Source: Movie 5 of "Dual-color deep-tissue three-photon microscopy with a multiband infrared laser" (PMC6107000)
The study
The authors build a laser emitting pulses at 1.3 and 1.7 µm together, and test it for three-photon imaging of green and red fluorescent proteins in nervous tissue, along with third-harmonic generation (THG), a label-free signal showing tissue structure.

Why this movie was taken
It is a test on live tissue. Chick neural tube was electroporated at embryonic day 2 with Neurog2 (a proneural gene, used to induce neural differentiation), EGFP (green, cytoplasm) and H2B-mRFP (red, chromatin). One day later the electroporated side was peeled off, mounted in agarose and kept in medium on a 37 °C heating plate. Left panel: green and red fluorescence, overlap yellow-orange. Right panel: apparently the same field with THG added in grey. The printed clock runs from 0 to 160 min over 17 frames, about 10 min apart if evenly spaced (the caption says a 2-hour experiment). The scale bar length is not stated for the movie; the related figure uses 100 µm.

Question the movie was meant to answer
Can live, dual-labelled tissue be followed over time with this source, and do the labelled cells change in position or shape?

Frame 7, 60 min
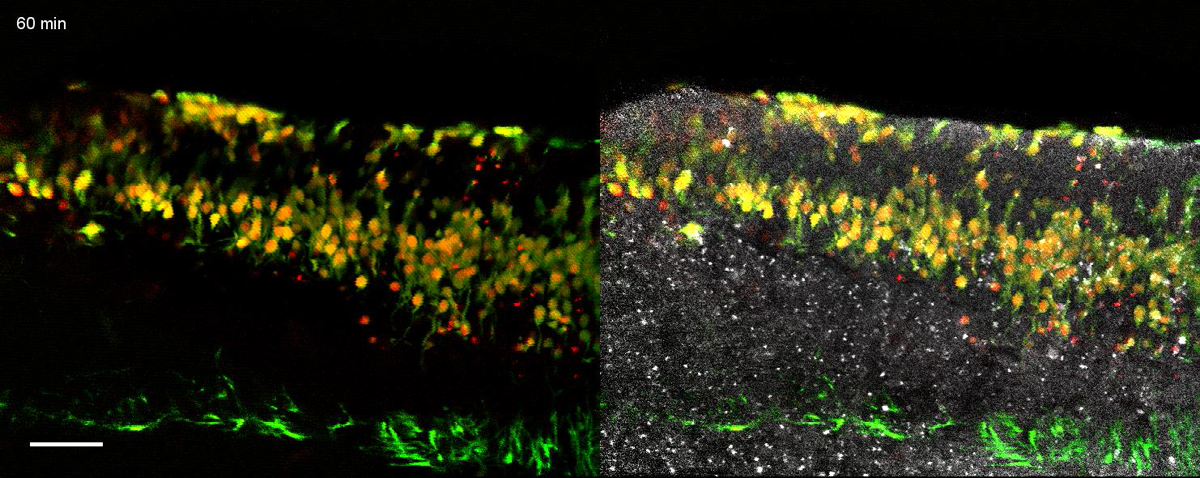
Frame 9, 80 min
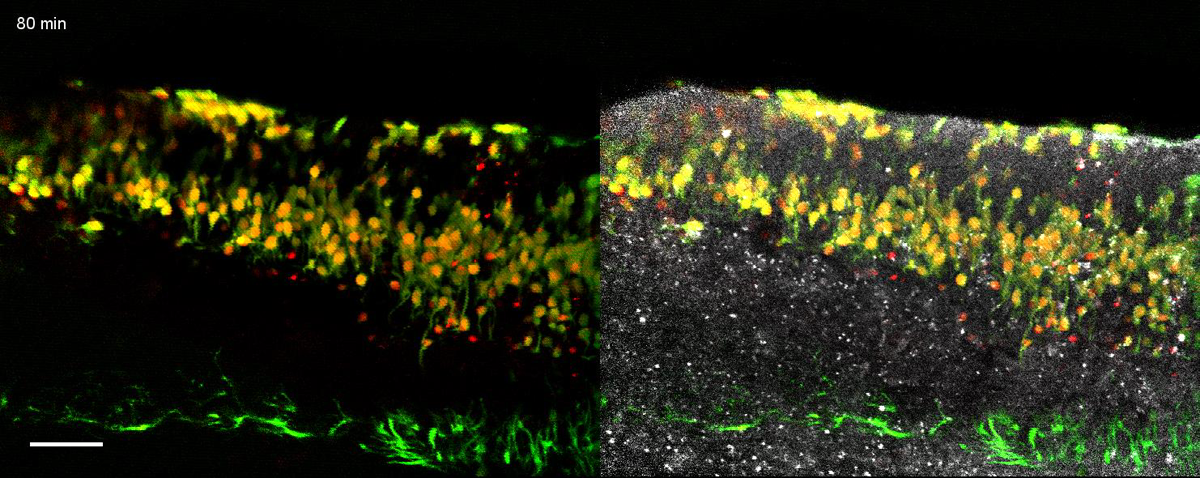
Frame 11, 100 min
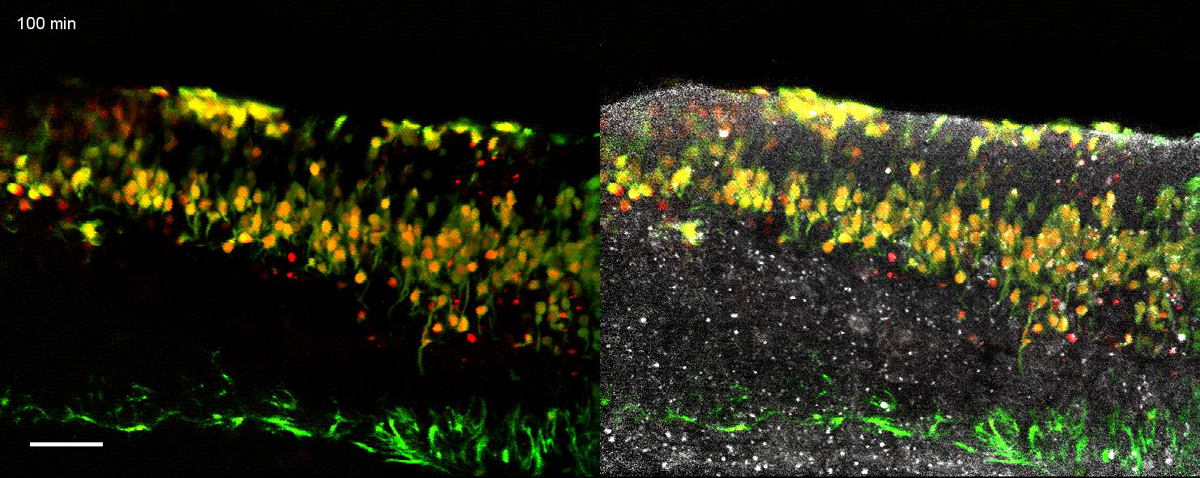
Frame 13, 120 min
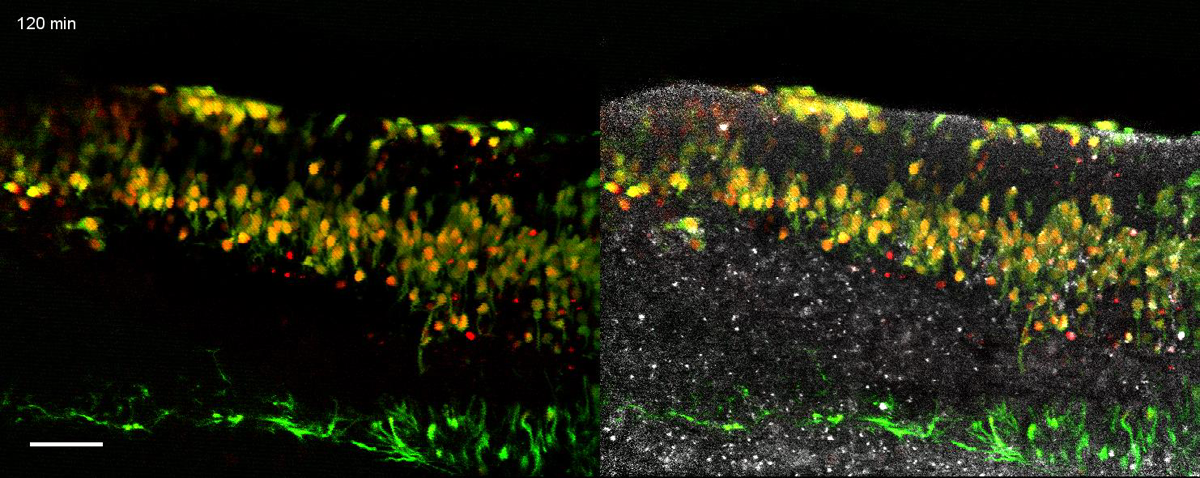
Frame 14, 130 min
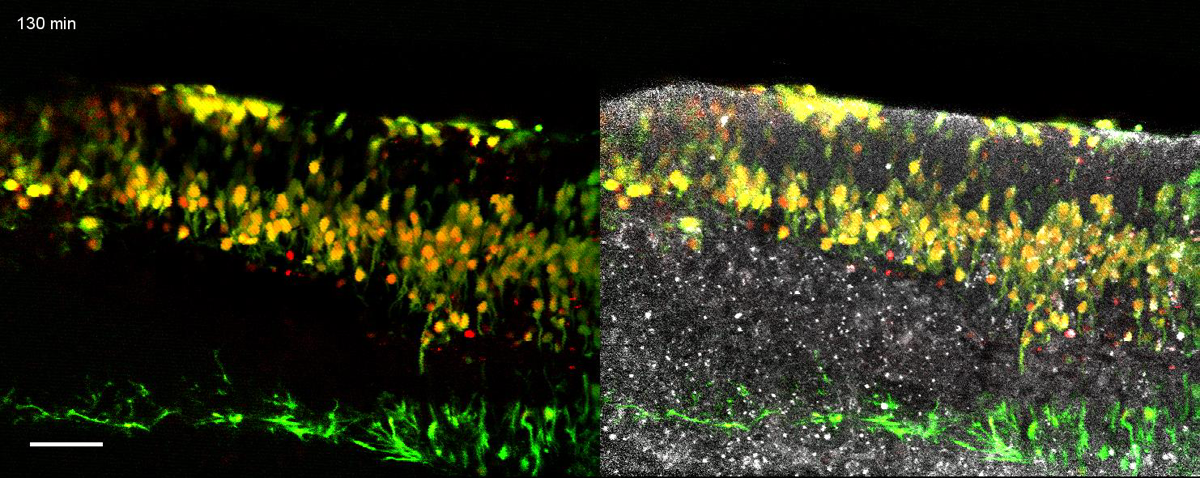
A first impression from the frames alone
Deep EGFP fibres change from lengthwise bundles to fanned, upright strands. Seen: early frames show EGFP fibres without H2B-mRFP running mostly along the slab. From about 50-60 min a fan of upright strands appears at the densely labelled end, spreads, and remains to 160 min. It is the largest structural change in the movie, and no labelled shafts visibly link these fibres to the band in this plane. Known: axons fan out when they defasciculate or turn, and radial cells form basal brush-like endings. Inference: axons may be turning or defasciculating, or a second fibre layer with a different orientation may be drifting into the plane. A cell body entering the plane among them at 100 min favours at least some refocusing. The identity and origin of the fibres are themselves unexplained.

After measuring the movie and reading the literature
Nerve-like fibres turn upright; cause unresolved
In one live slice of chick neural tube, a layer of glowing nerve-like fibres swings from lengthwise to upright over about 90 minutes, but the slice also moves and only one plane was filmed, so the film cannot tell fibres that turn from tissue that tilts, bends or drifts.

What cannot be settled comes first: only one plane was filmed and no depth stack accompanies it, so the cause of the change is untested. Two proxy tests for layer replacement, run late, did not support it.

What is seen, in one explant: below a band of Neurog2-electroporated neurons lies a layer of EGFP fibres, initially without labelled nuclei. At the densely labelled end they change from lengthwise to upright. The index at x 430-480 falls from +0.51 to -0.63, reaching 0.07 by 30 min, so onset is earlier than the first reader said. Of four blocks along the slab, two switch, the right one before the left; the rightmost is upright from the start and the sparse left end stays lengthwise. Thus the early layer was not all lengthwise.

Do axons turn? Patches in the fan can be followed: 43 of 54 survive from frame 1 to 10, rotating a median 55 degrees, against 12 degrees for 58 of 60 in the left fibres. That speaks against one layer simply replacing another, unless tracks slip between neighbours. It fits turning, tilting or bending equally. Nuclear turnover in the neuronal band is not higher at the switching end (15 of 52 tracked throughout, 9 of 37 at the other end), although the tracker is weak. One of three strand windows lengthens from its base.

The case for passive motion is that the explant climbs 10-21 px unevenly, that shaft pieces appear isolated mid-gap in two of three windows, that the one fan tip examined appears before its stem, and that two of 11 red spots brighten nearly in place beside a neighbour with constant green. The other nine trace to positions already green, so red gain or bleed is possible. A fixed E9 cord shows that depth alone can reverse orientation within 16 µm, in a different preparation.

I put passive tissue motion at about 65% (tilt or axial drift 45, in-plane bending 20) and real turning or growth at about 25%. Neurite identity is inference; motor outgrowth into sclerotome at this stage is known, but no fibre was traced to a cell body.

The authors' Fig. 3b shows the fan at two hours under 'process formation' and the Movie 5 legend reports normal development. The other live chick movie lacks such a layer, so repetition is not testable. A time-zero stack of about 20 µm would decide it.

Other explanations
1. Real turning, defasciculation or growth, about 25%. For: 43 of 54 fan patches tracked with 55 degrees median rotation; intermediate angles present; 1 of 3 windows extends from the base; one strand end moves about 10 px in 50 min, about 8 µm/h, within 5-75 µm/h for chick commissural axons (a different axon type). Against: 2 of 3 windows show isolated pieces first; non-rigid motion of the explant. Untested: growth cones, tracing to somata, molecular identity.
2. In-plane bending or stretching of the explant, about 20%. For: uneven drift and rotating patches. Against: labelled fibre area rises, which bending alone does not give.
3. Rising reporter, gain or green-to-red bleed, about 10%, for the brightening and late red only. For: 9 of 11 red spots sit on signal traced to pre-existing green; EGFP mean 18.9 to 25.1, THG 40.6 to 50.9. Against: it cannot rotate a pattern.
4. Radial-cell or crest processes rather than axons: identity rival, untested.

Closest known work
Nearest: PMC6107000 (opened), the same data, shown in Fig. 3b under 'process formation'; left over is only the orientation time course and its spatial order.
PMC8248161 (opened in passages): live chick spinal cord, commissural axons turning at the floor plate, 5-75 µm/h, single growth cones traced; here none is.
PMC9304555 (opened in passages): HH18 motor axons leave the neural tube in segments through sclerotome; same stage, possible identity; no live reorientation in passages read.
PMC2131750 (opened in passages): ectopic EGFP+ motor neuron somata in ventral roots after perturbation; a possible source of late nuclei, not Neurog2.
PMC10482005 (opened in passages): ex vivo chick neural tube imaging of axon elongation; no fan in passages read.
Abstract openings only: PMC7318612 (single-plane z-motion artefacts), PMC10022679 (axial and lateral drift), PMC7775108 (floor-plate glial process ramifications).

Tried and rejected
Splice or repeated frames: rejected. Pure rigid in-plane drift: aligned correlation of right fibres, frame 17 to 1, still 0.25, though the 14-px search limit was nearly reached. THG puncta as depth clock: too noisy, 0.56-0.69 between successive frames. Band lower edge as tilt gauge: too few cells per bin. Nuclear turnover as depth gauge: came out against a locally greater drift, but tracker is weak. 'Several bodies fade in' (my first version): narrowed to 2 of 11. Steadily rising gap shafts: not supported, counts fluctuate; left-gap control contaminated by band edge. Failed phase-correlation call (12) replaced; flawed first angle check (18) redone (24).

